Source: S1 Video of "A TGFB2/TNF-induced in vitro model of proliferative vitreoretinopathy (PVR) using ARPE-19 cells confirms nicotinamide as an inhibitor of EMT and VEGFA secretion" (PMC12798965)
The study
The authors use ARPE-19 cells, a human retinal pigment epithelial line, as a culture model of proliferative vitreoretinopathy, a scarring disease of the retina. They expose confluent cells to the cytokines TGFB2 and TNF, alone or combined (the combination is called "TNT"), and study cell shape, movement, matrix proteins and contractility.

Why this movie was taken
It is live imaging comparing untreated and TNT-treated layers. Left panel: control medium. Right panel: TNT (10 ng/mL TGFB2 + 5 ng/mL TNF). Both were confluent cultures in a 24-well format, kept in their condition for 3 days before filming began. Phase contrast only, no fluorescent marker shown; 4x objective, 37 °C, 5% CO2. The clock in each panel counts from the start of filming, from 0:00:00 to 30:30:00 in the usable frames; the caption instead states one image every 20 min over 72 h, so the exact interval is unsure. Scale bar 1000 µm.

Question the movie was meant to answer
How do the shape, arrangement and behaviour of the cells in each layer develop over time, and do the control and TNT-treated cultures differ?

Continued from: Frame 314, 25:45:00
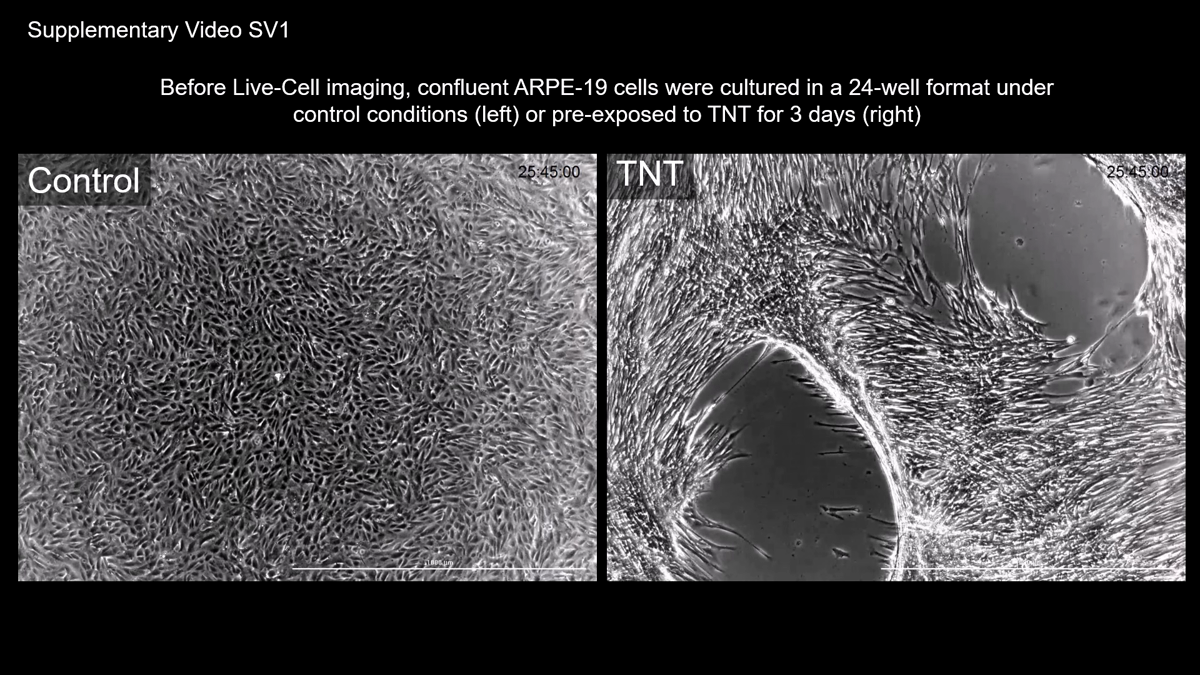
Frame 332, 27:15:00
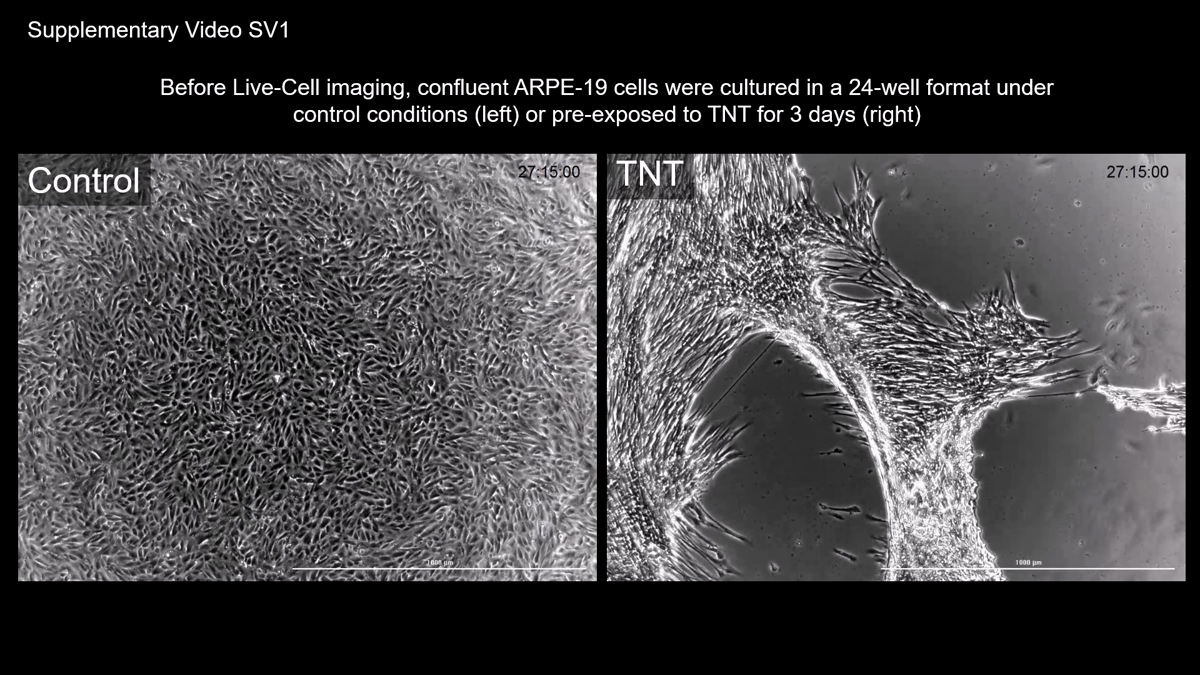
The TNT layer loses most of its remaining sheet near the right margin in bursts, consistent with stored tension released whenever supports fail. By 26:00 the bridges around the second hole have broken and its satellite gaps merge. By 26:15 its far rim has gone from view, leaving a compacted bright edge on the cells below. At the same time another opening enters from the lower right corner of the field, and it widens to roughly 300 µm by 27:00 as strands across it part, so the sheet between is now thinned from two sides. By 27:15 that sheet has pulled away, leaving a new gap at least 700 µm wide. Only a thin strand links the tissue to a bright remnant at the margin.

The lower central stream is squeezed into a dense column about 300 to 370 µm wide, its spindle cells shortened and disordered, so my suggestion that this stream stayed anchored no longer holds there. The upper cells remain long and spread, probably still gripping the substrate, though a slit opens near the oblique stream, perhaps as load shifts there. Individual cells stranded in the first tear also hold their positions, so local adhesion varies.

The control sheet remains intact.

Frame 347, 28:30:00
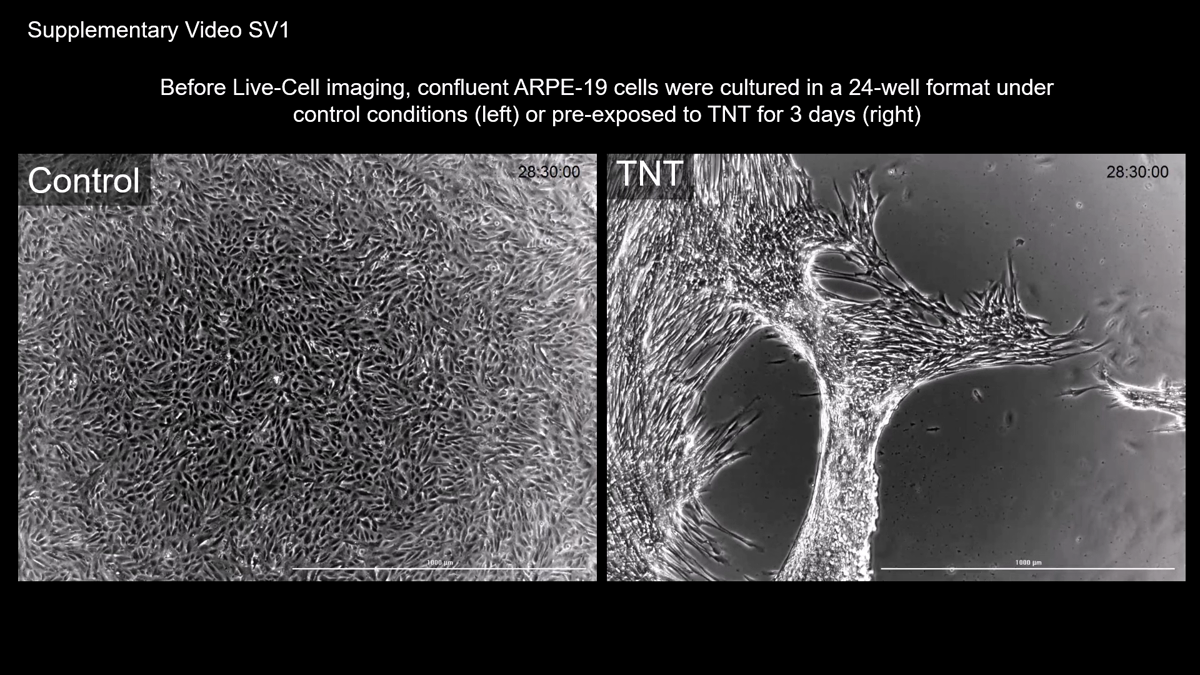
The lower TNT column, already peeled from its surroundings, now behaves like a loose cable under tension. By 27:30 the strand to the remnant at the right margin has parted, and the column's neck has narrowed from roughly 300 to 200 µm, bunching its cells further. After slower thinning, the lower column swings more than 300 µm toward the first tear between 28:15 and 28:30, and its bowed side reverses curvature. That is recoil rather than crawling; an attachment probably failed below the field. The column sweeps across the spot where stranded cells had held on, so they are probably covered or dragged away.

Near the oblique stream, the slit widens gradually and further slits open, separated by thin bridges of stretched cells, while the tissue on the column side compacts into a thick rim. This supports load shifting there. The pointed arm keeps long, aligned cells and its tip barely moves, so its anchorage probably persists.

The control sheet remains intact.

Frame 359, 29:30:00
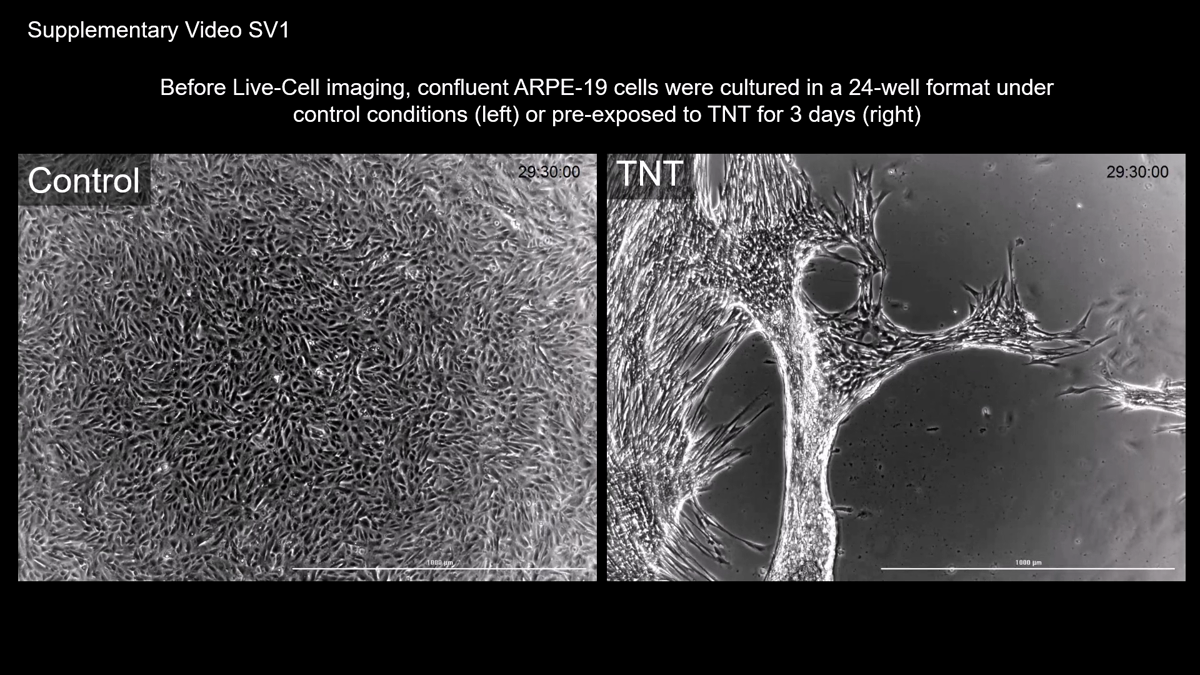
The TNT column keeps shortening sideways under tension, and its pull now breaks the tissue joining it to the oblique stream. Little changes until 29:00 except gradual narrowing and drift of the column. Between 29:00 and 29:15 strands inside the slit give way, leaving a round hole, and the neighbouring rim snaps back into a deep notch. The arm loses about half its width near its base by 29:30 and its cells there fall out of line, yet its tip and spikes barely move, so their anchorage still probably resists the pull.

The column thins from roughly 190 to 145 µm, straightens and shifts over 100 µm into the first tear, making that gap smaller by displacement rather than healing. As it moves off, a few elongated cells come out from under its trailing edge, still on the substrate, so the column was probably sliding above them. A bright fold where arm meets column suggests detached tissue being gathered in.

The control sheet remains continuous; a short bright streak of cells near its upper right grows slightly over this hour and could be an early fold, though it stays small and opens no gap.

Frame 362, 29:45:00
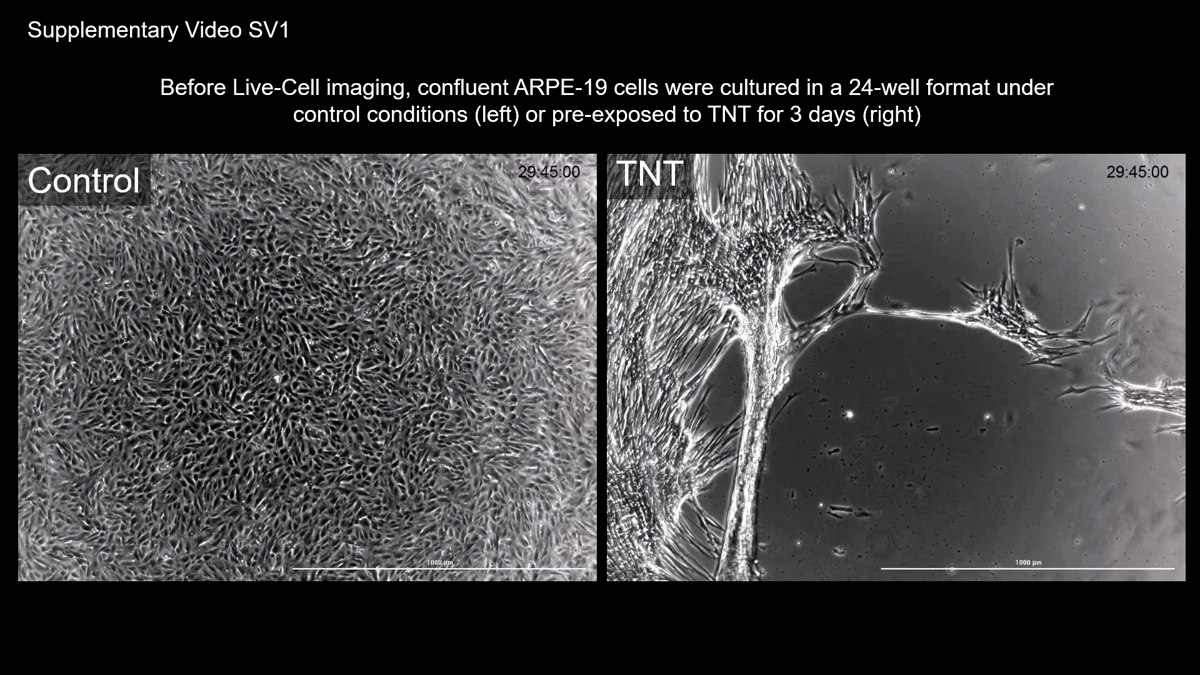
The TNT tissue gives way where arm meets column: within 15 minutes the web of disordered cells there collapses into the column and the inner arm. The column halves to roughly 80 µm wide and swings up to about 200 µm further across the first tear, while a stretch of arm about 350 µm long narrows to a taut strand some 30 µm thick. The hole beside it is drawn into a slanted oval, as expected if its rim is pulled toward the moving column.

The arm's tip and spikes barely move, so the strand is now probably stretched between that firm anchorage and the contracting tissue. Its thinning likely combines detachment with cells being drawn into line; matrix may share the load. Where the column lay, several cells stranded in the first tear before it swept across, including a side-by-side pair, are uncovered again in the same places. They had been covered, not dragged away, so the column no longer gripped the substrate there while these cells still did.

The control sheet remains intact, and its bright streak has faded, weakening my suggestion of an early fold.

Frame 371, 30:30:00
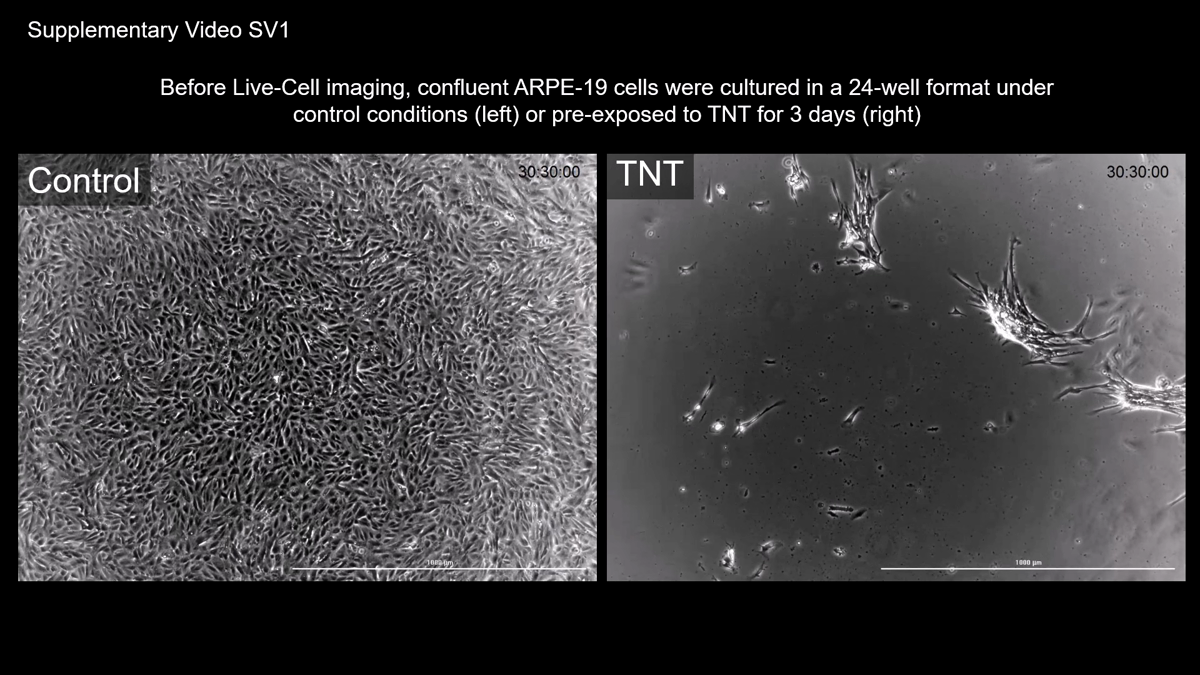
The TNT sheet fails completely: the taut strand to the arm gives way, and the remaining oblique stream and column then detach together. Little changes until 30:00. By 30:15 the strand has parted and its far stump has recoiled into the arm's tip, bunching cells there, while the rim of the hole beside the column straightens into a tight band. At the top of the field, the narrow slit already present between the upper oblique stream and the sheet on its far side springs open, and that sheet's new edge recoils into a bright fold. By 30:30 a sheet about 0.8 by 1.4 mm has left the field, far too fast for crawling or death. It probably recoiled toward an attachment out of view or floated off after its last strong adhesions failed; medium movement could have helped.

The arm's tip, a spiky fragment above and scattered spindle cells remain in place, so some adhesions outlasted the tissue links. One rounded cell in the gap has respread, so at least some left-behind cells are alive.

The control sheet stays intact and locally ordered to the end, so the collapse is specific to the TNT culture here.

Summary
Retinal pigment epithelial cells can hold a stable sheet as long as the contractile load is balanced by cell-cell links and substrate adhesion. After three days in TNT, the cells already formed long, spindle-shaped streams with smooth patches between them (0:00). Until about 16:00 these cells closed most patches and rearranged locally: rows curved into one another across the cross-hatched zone, while a whorl formed near the right margin. The layer looked as if it was healing while it probably built up tension. Between 19:15 and 19:30 it tore at the lower end of the zone where streams meet. A second hole opened in the whorl's core by 22:30. Failure then spread in jumps separated by pauses, leaving a narrowing column and a strained arm by 28:30. By 30:30 the remaining sheet had left the field, and only anchored fragments and scattered cells stayed behind. Such speed fits recoil of a pre-tensed sheet better than crawling or gradual death. Actomyosin is the probable force source, but neither force nor matrix is visible. Control cells kept a continuous, locally ordered sheet throughout.

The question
The movie clearly shows that these two cultures differ, and answers partly why. Control cells stay short, only locally aligned and continuous, with small adjustments in place, about 6 µm net in 4 hours (0:00 through 30:30). TNT cells are elongated, aligned over long distances and two to three times more mobile from the start; their overall alignment hardly changes up to 16:00, then the layer tears, retracts and detaches (20:00, 23:00, 28:30, 30:30). The shape change itself mostly preceded filming, so its onset is not seen. One field per condition cannot show how reproducible the timing is. In the paper's nuclear movie (S2 Video), another TNT culture gathers gradually into dense aggregates over a stated 72 h, without its field being stripped, so sudden detachment may be one outcome among several. In ARPE-19 cells from other work, TGFB2 alone gave no aggregates, TNF alone a few and both together many (PMC5515442); this movie cannot test that. It also cannot say whether stronger contraction, weaker adhesion or both cause the failure. Events between 30:30 and the stated 72 h are not covered.

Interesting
1. The first tear appeared where misaligned streams met, and the second in a whorl's core that had formed between about 8:00 and 16:00. Alignment defects may concentrate stress or have weak links; in simulated monolayers, paired defects can open holes when substrate friction is low (PMC13469578). Sure of the second site, less of the first, which was cut by the edge of the field; unsure of the cause, with only two sites. Test: map orientation and traction before rupture in many wells, or impose defects with patterned substrates.

2. TNT cells closed gaps for hours before the sheet failed abruptly. Refilling may mask rising tension until adhesion reaches a limit. Sure of the sequence, less so of the mechanism. Test: laser-cut the layer at several times and measure recoil; add blebbistatin or a ROCK inhibitor before 19:00 and ask whether tearing is prevented.

3. Some cells and the arm's tip held the substrate while the sheet left. Cells stranded in the first tear were covered by the swinging column and reappeared in the same places at 29:45, and one rounded cell respread. Adhesion may vary strongly between cells, or cell-cell links may break first. Sure that some cells stayed, unsure why. Test: image labelled paxillin, cadherin and fibronectin live, with a viability dye.

